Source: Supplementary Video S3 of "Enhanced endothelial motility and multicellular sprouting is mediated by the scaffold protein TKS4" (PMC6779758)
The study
The authors silence the Tks4 gene in primary human endothelial cells with siRNA and use time-lapse microscopy and cell tracking to test what Tks4 does in cell movement on flat surfaces, in 3D gels and in multicellular sprouting. Tks4 is known as an organizer of the cytoskeleton in lamellipodia and podosomes.

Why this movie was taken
It is the flat-surface (2D) motility test in a second endothelial cell type, human cardiac microvascular endothelial cells (HMVEC-C), for comparison with umbilical vein cells. Cells move at random on fibronectin-coated plastic. Two parallel cultures are shown side by side: left, control siRNA (control-si); right, Tks4-specific siRNA (Tks4-si). Phase contrast, 10x objective, no fluorescent marker. Methods give one image every 10 min for motility recordings; the printed clock runs from 0 h to 22 h. Scale bar 100 µm.

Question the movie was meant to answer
How do these cells move on a flat fibronectin-coated surface with and without Tks4 silencing, and do the two cultures differ?

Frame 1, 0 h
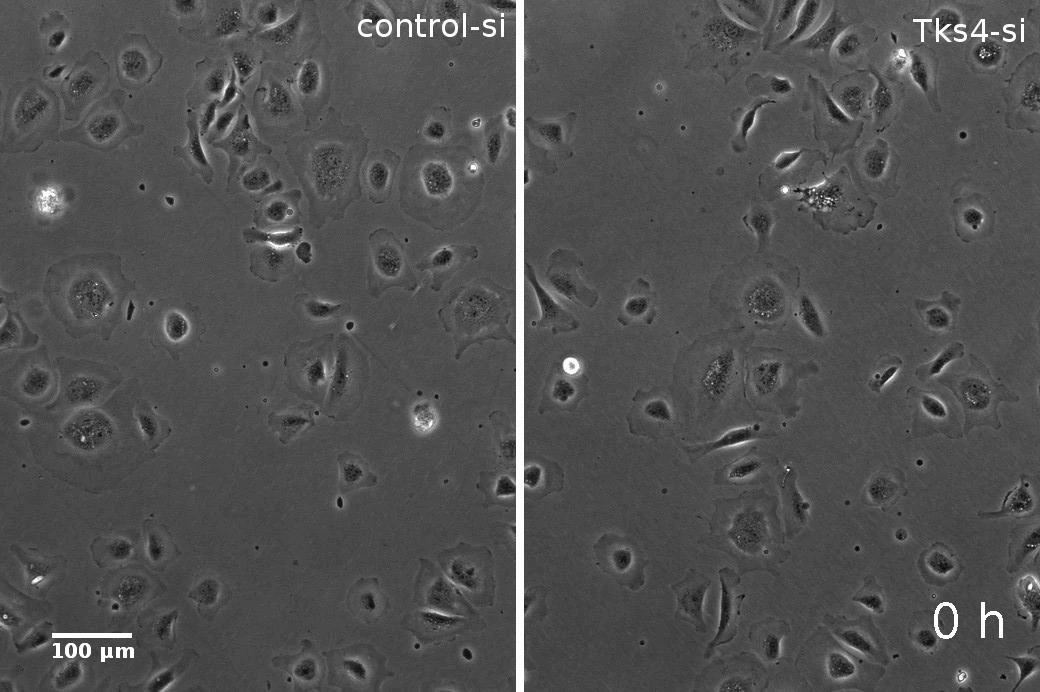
These human cardiac microvascular endothelial cells normally line small vessels as a sealed sheet, but plated sparsely they crawl individually. Each grips fibronectin through integrins, pushes out a thin actin-driven lamella, and pulls its body forward by actomyosin contraction while the rear lets go. With no imposed gradient or wound, each cell's direction depends on its own polarity and on chance contacts. Tks4 is a scaffold known to organize actin in lamellipodia and podosomes, so silencing it tests whether protrusion on a flat surface, and therefore speed or persistence, depends on it.

Both cultures start attached, spread and well below confluence, with open substrate around single cells and loose clusters. Thin lamellae surround thick, granular cell bodies in Tks4-si as well as control-si cells, so silencing has not abolished adhesion or spreading, although the extent of knockdown cannot be seen here. Both populations are mixed: very broad, flat cells with lamellae on nearly all sides, probably weakly polarized, sit among smaller or spindle-shaped cells that look more polarized. A few bright, rounded cells are poorly attached; the granular ones in the control are probably dying. Density and shapes look broadly similar, so any difference must come from movement, which one frame cannot show.

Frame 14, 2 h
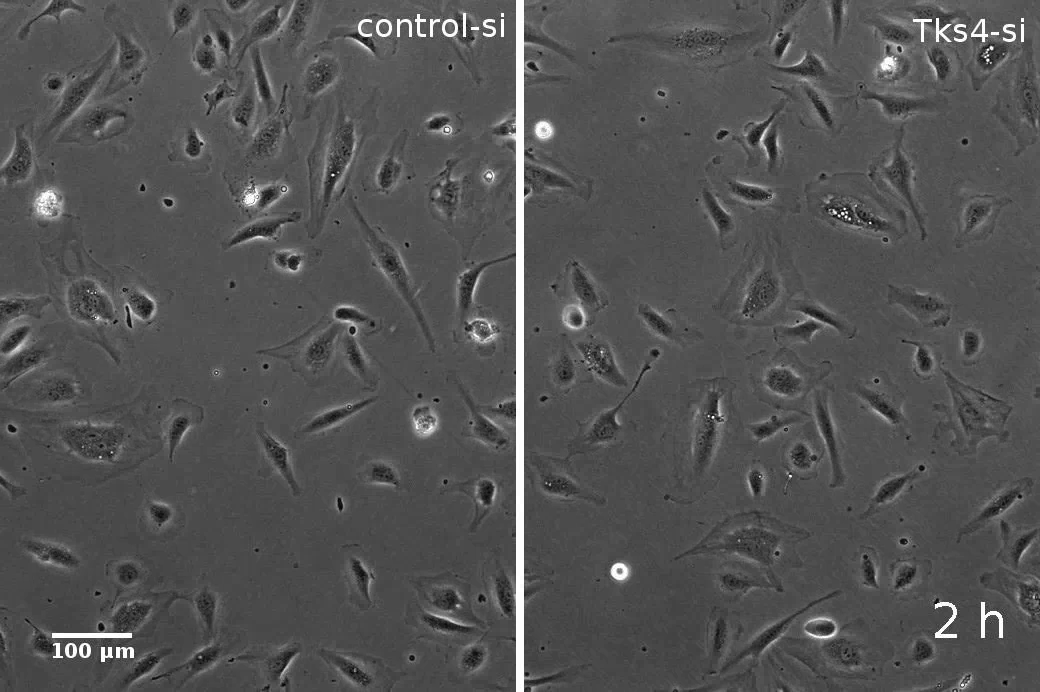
Many cells in both cultures pass from a spread, weakly polarized state to an elongated one, progressively over about two hours. Broad discoid cells draw in their flanks and extend along one axis, and the share of bodies at least twice as long as wide rises from roughly a fifth to a third in each culture. One control cell stretches to roughly 200 µm while its body barely advances, so elongation is not the same as travel, although many smaller cells do shift position. Probably Rac-driven protrusion becomes confined to the ends while Rho-driven contraction narrows the sides. Because the change overlaps in the two cultures, a shared trigger such as fresh medium or growth factors is possible, but none is shown. Tks4-si cells polarize too, so this step does not visibly need normal Tks4 levels.

Cells also turn over. Two Tks4-si cells round up and each becomes two respreading daughters within about half an hour, and others have rounded smoothly by the end, probably entering mitosis. A control cell in a touching pair divides in the same way, its daughters respreading and separating. Another control cell blebs, and a broad one collapses abruptly, possibly dying. No clear motility difference is visible yet.

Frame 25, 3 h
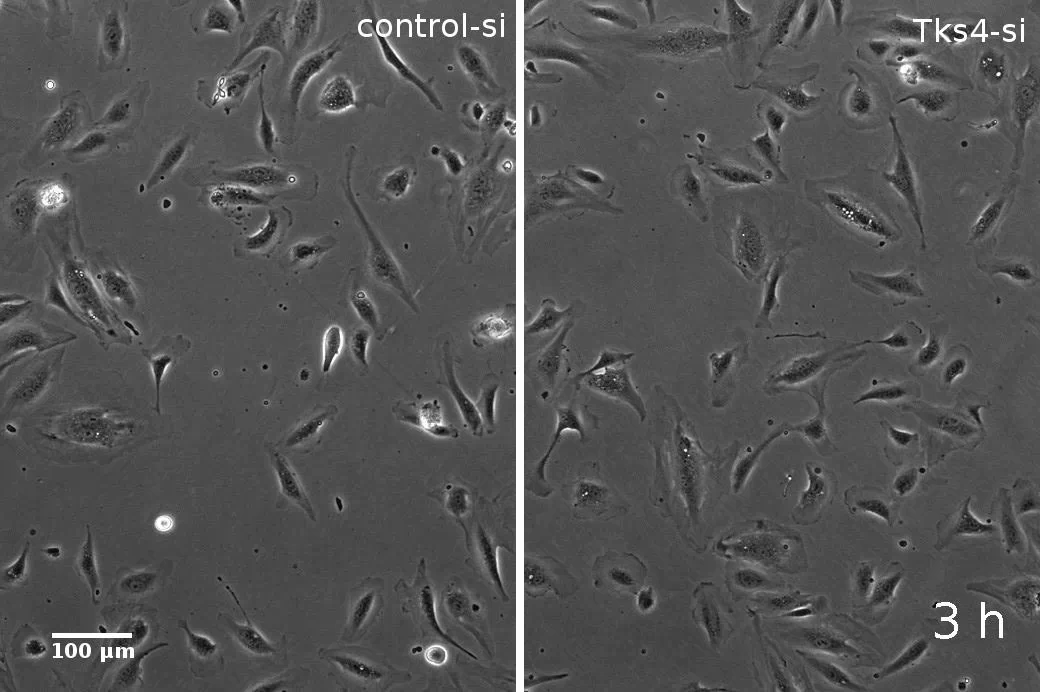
Polarity now proves changeable: the elongated form is a phase that cells pass through, not a settled state. The long control spindle cell retracts one end and extends the other while its body stays nearly in place, and a neighbouring spindle becomes a crescent with a lamella along its convex edge. A large granular control cell does travel, pulling in its long tail as it advances. Probably Rac-driven protrusion and rear contractility keep being reassigned within each cell.

In Tks4-si, a spindle moves off while the tip of its tail stays fixed, and a thin strand remains on the substrate, so the tail evidently tore rather than let go. Smaller cells relocate in both cultures while several of the broadest stay put, so cell-to-cell variation still masks any silencing effect.

The division inferred for rounded Tks4-si cells gains support: one becomes a doublet, then two respreading cells. Control cells do the same, so mitotic rounding and re-adhesion continue in both cultures.

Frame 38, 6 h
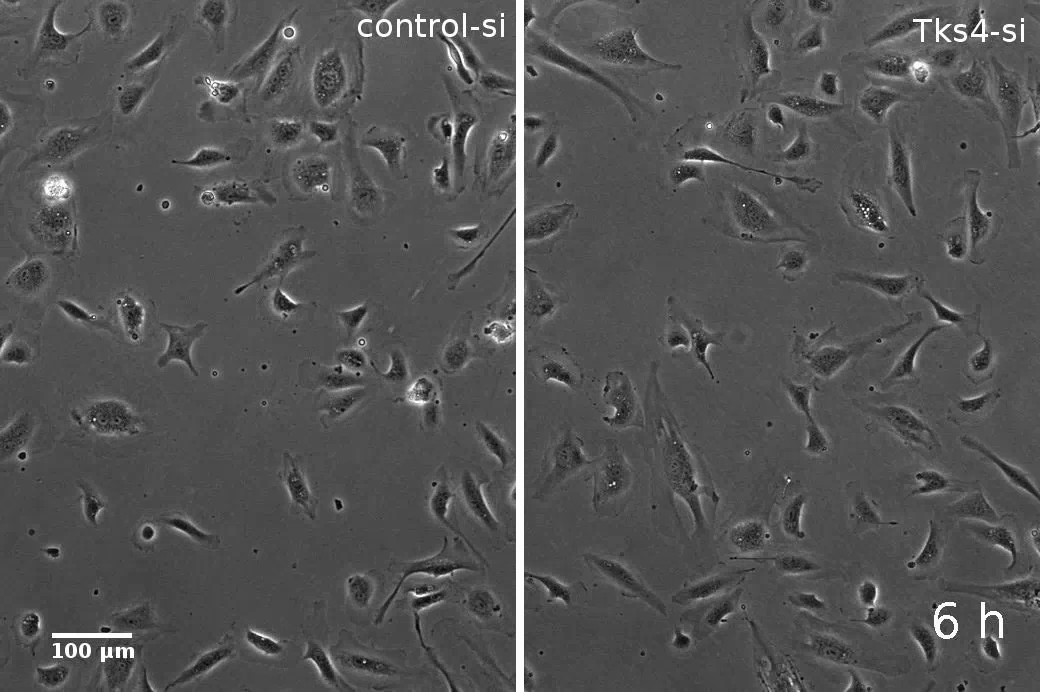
Polarity reversal now becomes real travel. The long control spindle cell releases its lower end within about 10-20 min, then draws its body roughly 80 µm back along its former tail over the next hour or more and widens there. Probably adhesion release at one end lets actomyosin contraction pull the body toward the still-attached, protruding end. Its earlier near-immobility was thus a stall before a decisive move.

Division also feeds the motile population. A bright control cell splits into two rounded daughters that flatten within about half an hour. Another rounded cell yields two daughters that stay joined by a thin bridge for about 20 min, probably until abscission; they are now only about 40-50 µm apart, one elongated and crawling, the other still compact. Two migrating control cells touch, deform and begin to part, so contact does not always produce a lasting junction.

Tks4-si cells also relocate and change shape, while a broad elongated cell and a granular one barely advance. Silencing evidently leaves crawling possible; a modest speed or persistence difference would require tracking.

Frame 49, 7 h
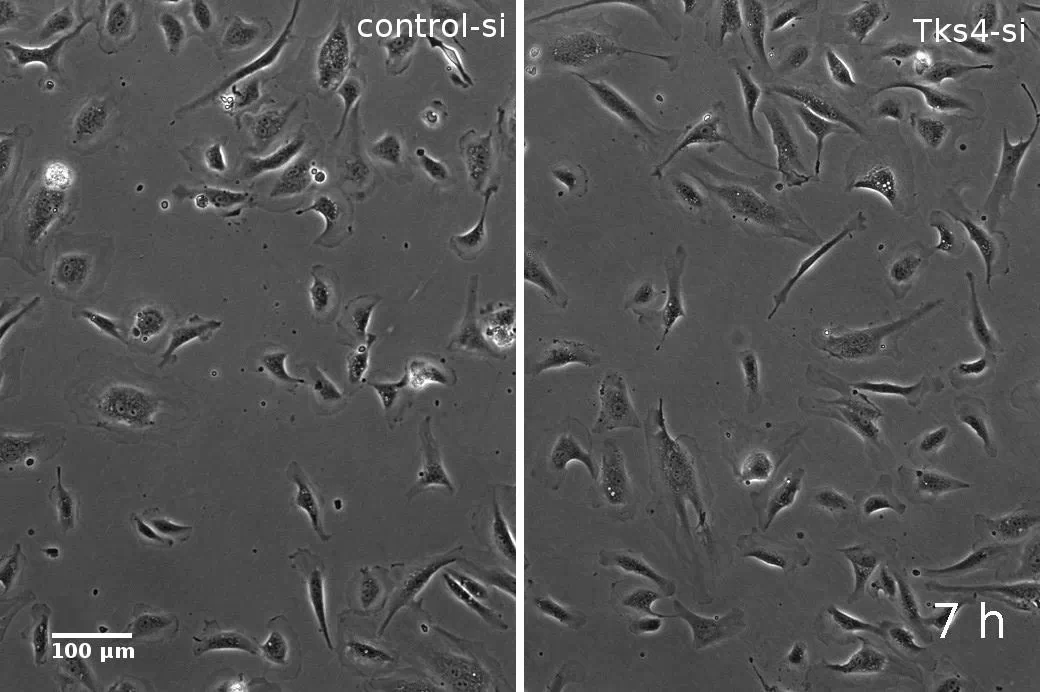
Cells in both cultures are resolving competing protrusions into one axis, which may or may not lead to travel. A four-armed control cell loses its side arms and becomes bipolar with its body nearly in place, probably because the strongest front claims Rac and membrane while tension pulls in the rest. A discoid Tks4-si cell does the same, stretching into a spindle roughly 170 µm long around an almost fixed centre.

Other cells convert polarity into displacement. A control spindle advances about 75 µm, reels in its tail and fans out a crescent lamella beside a granular neighbour. A small control cell meets a long spindle process, then separates, so contact again proves transient. In Tks4-si, a dumbbell-shaped pair parts and one partner moves tens of micrometres away.

The broadest cells in both cultures hardly move; a control one enlarges its all-round lamella instead, consistent with balanced traction. Polarization, retraction and crawling thus persist after Tks4 silencing, with no difference evident by eye.

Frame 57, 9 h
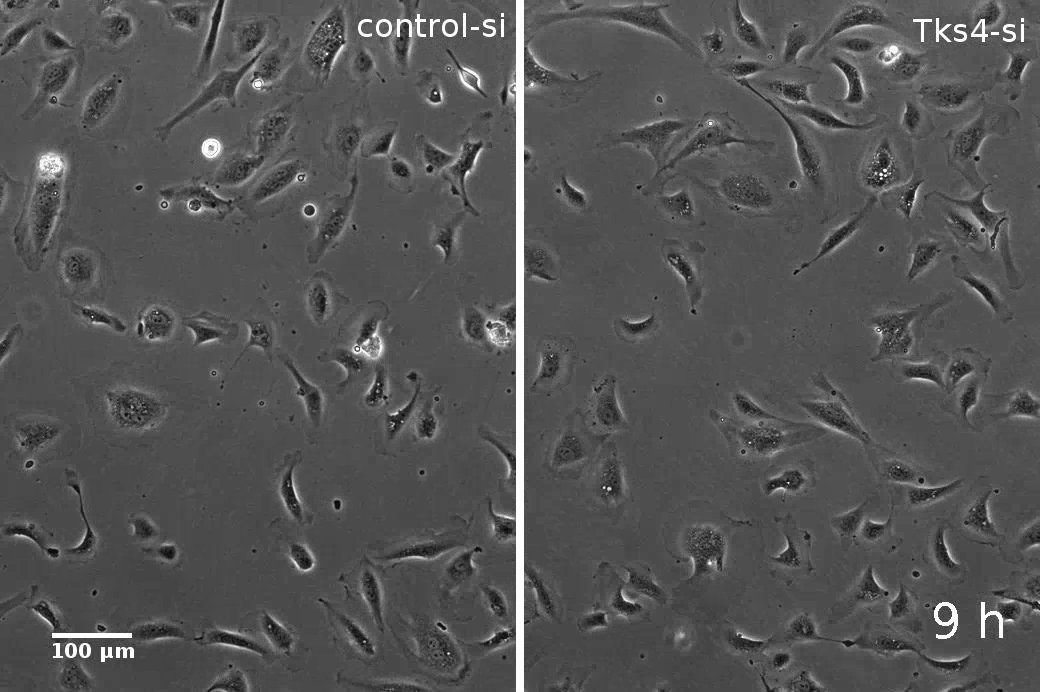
Stored traction is being released: cells that had been held stretched let go at one end and recoil, so slow elongation gives way to fast retraction. In Tks4-si, the very broad cell of about 250 µm pulls in its long extensions within roughly 20-30 min, briefly re-forms side arms, then compacts with its body some 80-90 µm away. A second long Tks4-si cell shortens into a polygon, while a thin spindle keeps advancing along its axis. Probably actomyosin tension overcomes weakening integrin adhesions at one end. The 7 h view that the broadest cells hardly move therefore holds only until they detach, although a broad control cell remains in place.

Control cells follow the same cycle: one frees the tail tethering it to a granular neighbour, rounds into a crescent, then re-elongates.

Division continues too. A control cell rounds up, stays rounded for a few frames and becomes two respreading daughters; another has just rounded, probably for mitosis. Still, no silencing effect is evident by eye.

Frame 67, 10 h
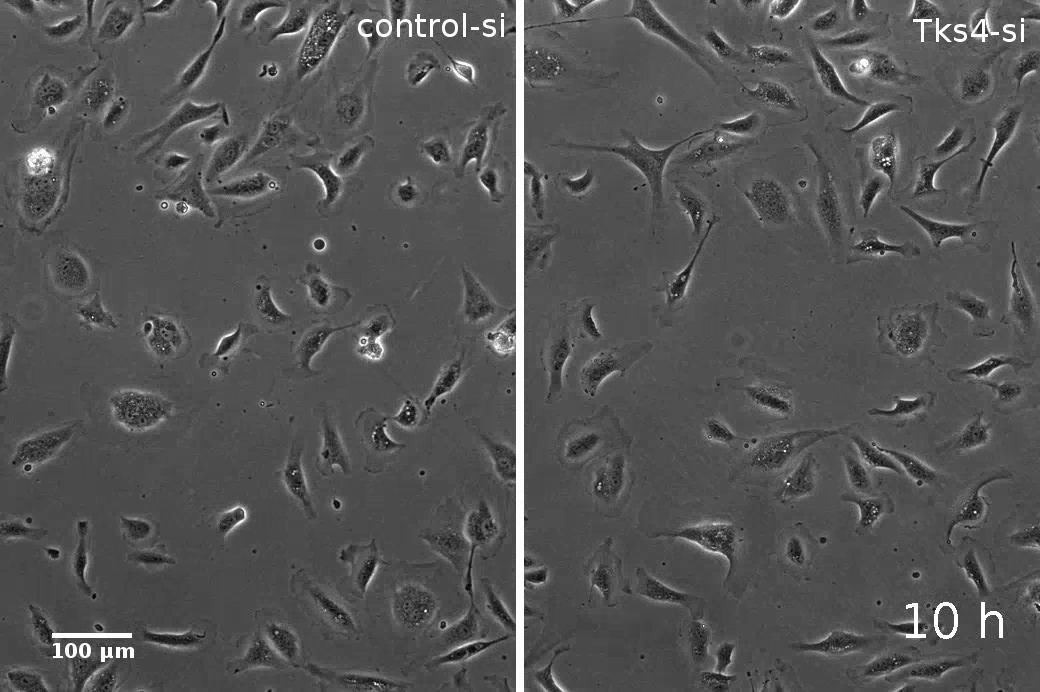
Rounded control cells now complete division, which confirms the mitosis suspected at 9 h. The phase-bright cell splits into two small daughters that flatten and part by tens of micrometres. A second granular control cell pulls in its spread body, rounds and becomes a doublet within roughly 40 min. Integrin adhesions probably disassemble for mitosis, then rebuild as the daughters regain lamellae.

Between divisions, traction keeps being redirected. Two control cells pull apart, drawing out a thin strand that then breaks or detaches; one shortens into a crescent. A control spindle elongates, swings its axis nearly sideways and becomes a crescent with little net travel, while the broad granular control cell stays put.

Tks4-si cells also remodel: one reels in its long tail, a discoid cell grows pointed arms, and an angular granular cell re-spreads into a disc. Polarity thus forms and dissolves after silencing too; no motility difference is evident by eye.

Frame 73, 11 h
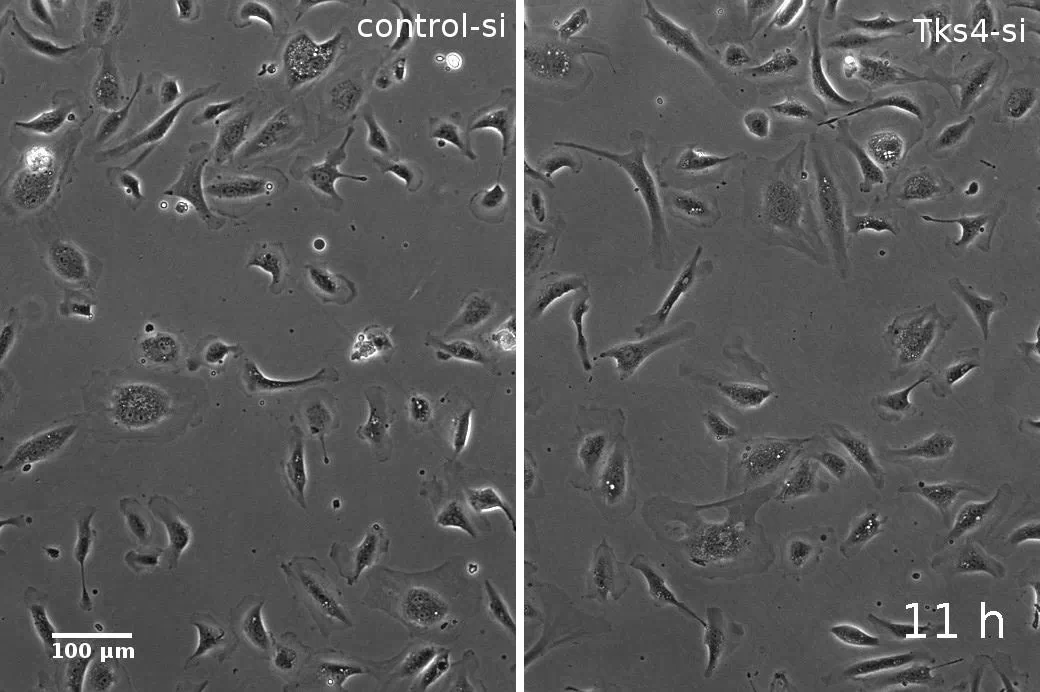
Protrusions that lost anchorage or contact are now quickly reused to build new fronts, so polarity turns within an hour. A control cell parts from its neighbour beside the bright debris, compacts, then re-extends almost at right angles into a crescent about 115 µm long. Another pulls free of a touching partner, reels in its thick tail within about half an hour and flattens. A third moves up while its tail thins and shortens to a bulb, probably as rear adhesions yield to actomyosin tension.

Tks4-si cells rearrange equally: the pointed-armed cell reverses into a broad lamella about 170 µm across, so large-scale spreading survives silencing. A three-armed cell loses one arm and becomes bipolar, and another cell advances roughly 60-70 µm.

A bright control cell stays rounded throughout without visible division, so mitosis, detachment and death remain possible. The broad granular control cell still stays put, and no motility difference is evident by eye.

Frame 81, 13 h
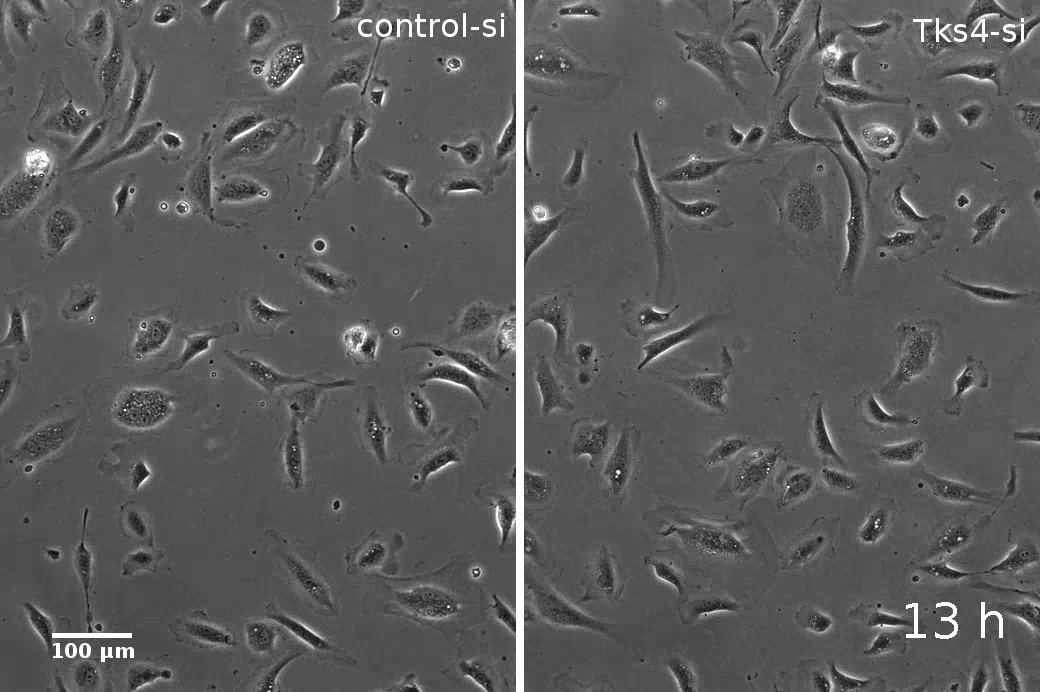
Cells in both cultures keep rebuilding their polarity, and here the route from many arms to one axis can be followed. The star-shaped control cell retracts its arms into a crescent, then elongates into a spindle with a thin tail that shortens, while its body shifts little. A smaller control cell passes from crescent to teardrop to crescent again and travels roughly 60 µm, probably by alternating front protrusion with rear release.

Contacts now persist longer: one control cell moves up to a neighbour and aligns alongside it, and another crawls to a long process and stays against it, perhaps through early junctions. The rounded control cell from 11 h has gone, leaving only a small refractile remnant and no evident daughters, which favours detachment or death.

In Tks4-si, a compact cell rounds up and divides into two respreading daughters within about an hour. The broad-lamella cell narrows, and a three-armed one becomes a spindle about 200 µm long, its body nearly fixed. Mitosis and repolarization thus continue after silencing, with no motility difference evident by eye.

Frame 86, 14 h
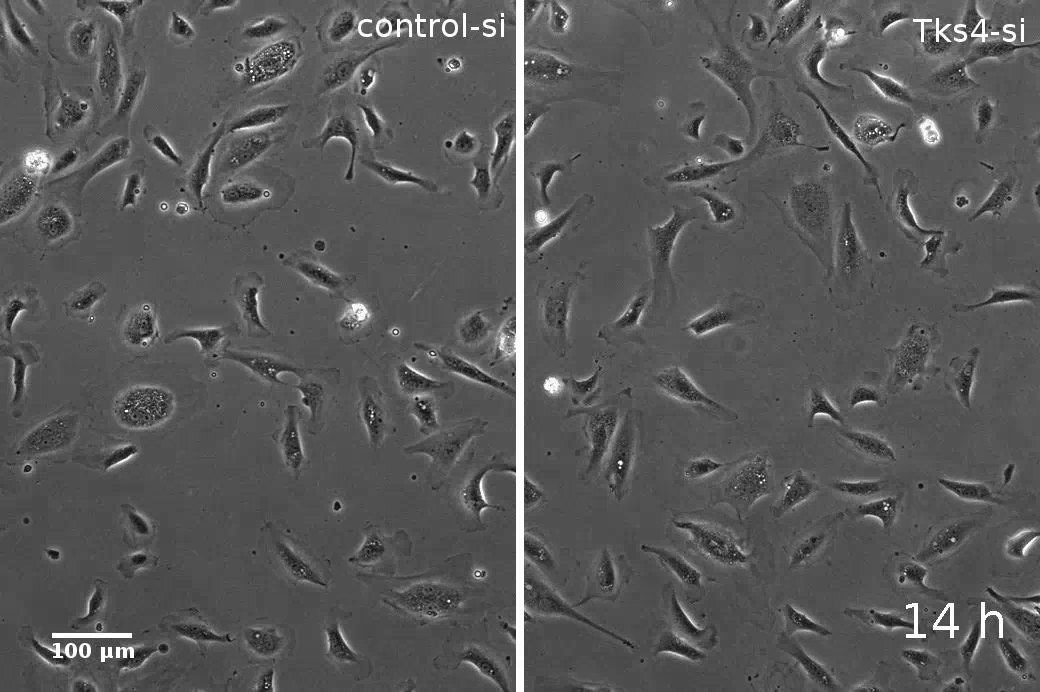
Stored tension is again turning into displacement, as long cells in both cultures let go at one end. The roughly 200 µm Tks4-si spindle, nearly stationary earlier, draws in its upper end, shortens to about 130 µm and shifts its body toward the lamella at the opposite end. A curved neighbour detaches from the cells above, reels in its tail within about 30-40 min and broadens. Two control cells also retract long tails; one re-extends as a spindle, the other advances about 50 µm. Release of rear adhesions under actomyosin tension probably drives all four, so tail retraction clearly survives silencing.

An aligned control pair separates, so that contact was transient after all, while the cell beside the long process stays in contact.

Two Tks4-si cells round into phase-bright bodies within about 20 min. One is smooth and already lengthening, which favours mitosis, although no separated daughters are visible; the more granular one may be dying. The broad granular control cell stays put; no motility difference is evident by eye.

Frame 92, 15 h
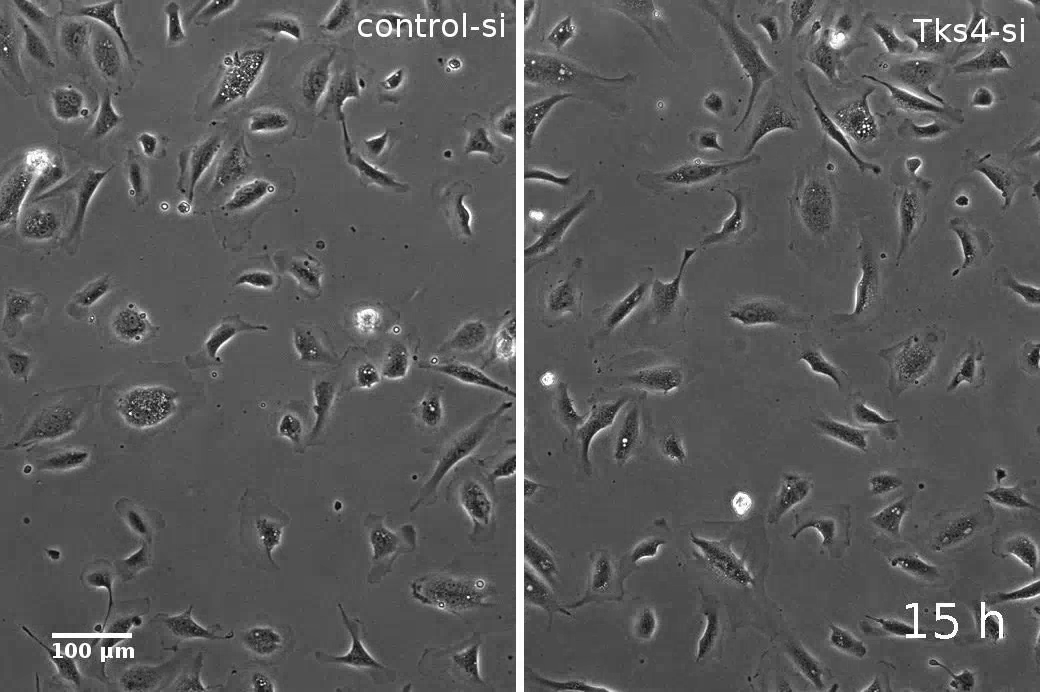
Contacts are now giving way as cells pull in opposite directions. The three-cell control chain along the long process breaks up, its middle cell drawing in both ends and compacting, so the contact that seemed to be lasting at 13-14 h was also temporary. A Tks4-si cell narrows its upper end into a thin tether reaching a crescent-shaped neighbour, then shortens it as the body moves away. Actomyosin tension probably exceeds weak early junctions and rear adhesions.

Polarity does not guarantee travel. A many-armed control cell elongates to about 165 µm around a nearly fixed centre, whereas a Tks4-si cell reels in its tail and advances roughly 40 µm behind a broad lamella.

The rounded cells in Tks4-si now reveal different fates. The smooth one from 14 h splits into two daughters that respread, confirming mitosis, whereas the granular one stays bright and compact, which favours death. A spread, granular Tks4-si cell then rounds within about 20 min, its edge rough at first, and stays phase-bright without dividing. The broad granular control cell remains in place; no silencing effect is evident by eye.

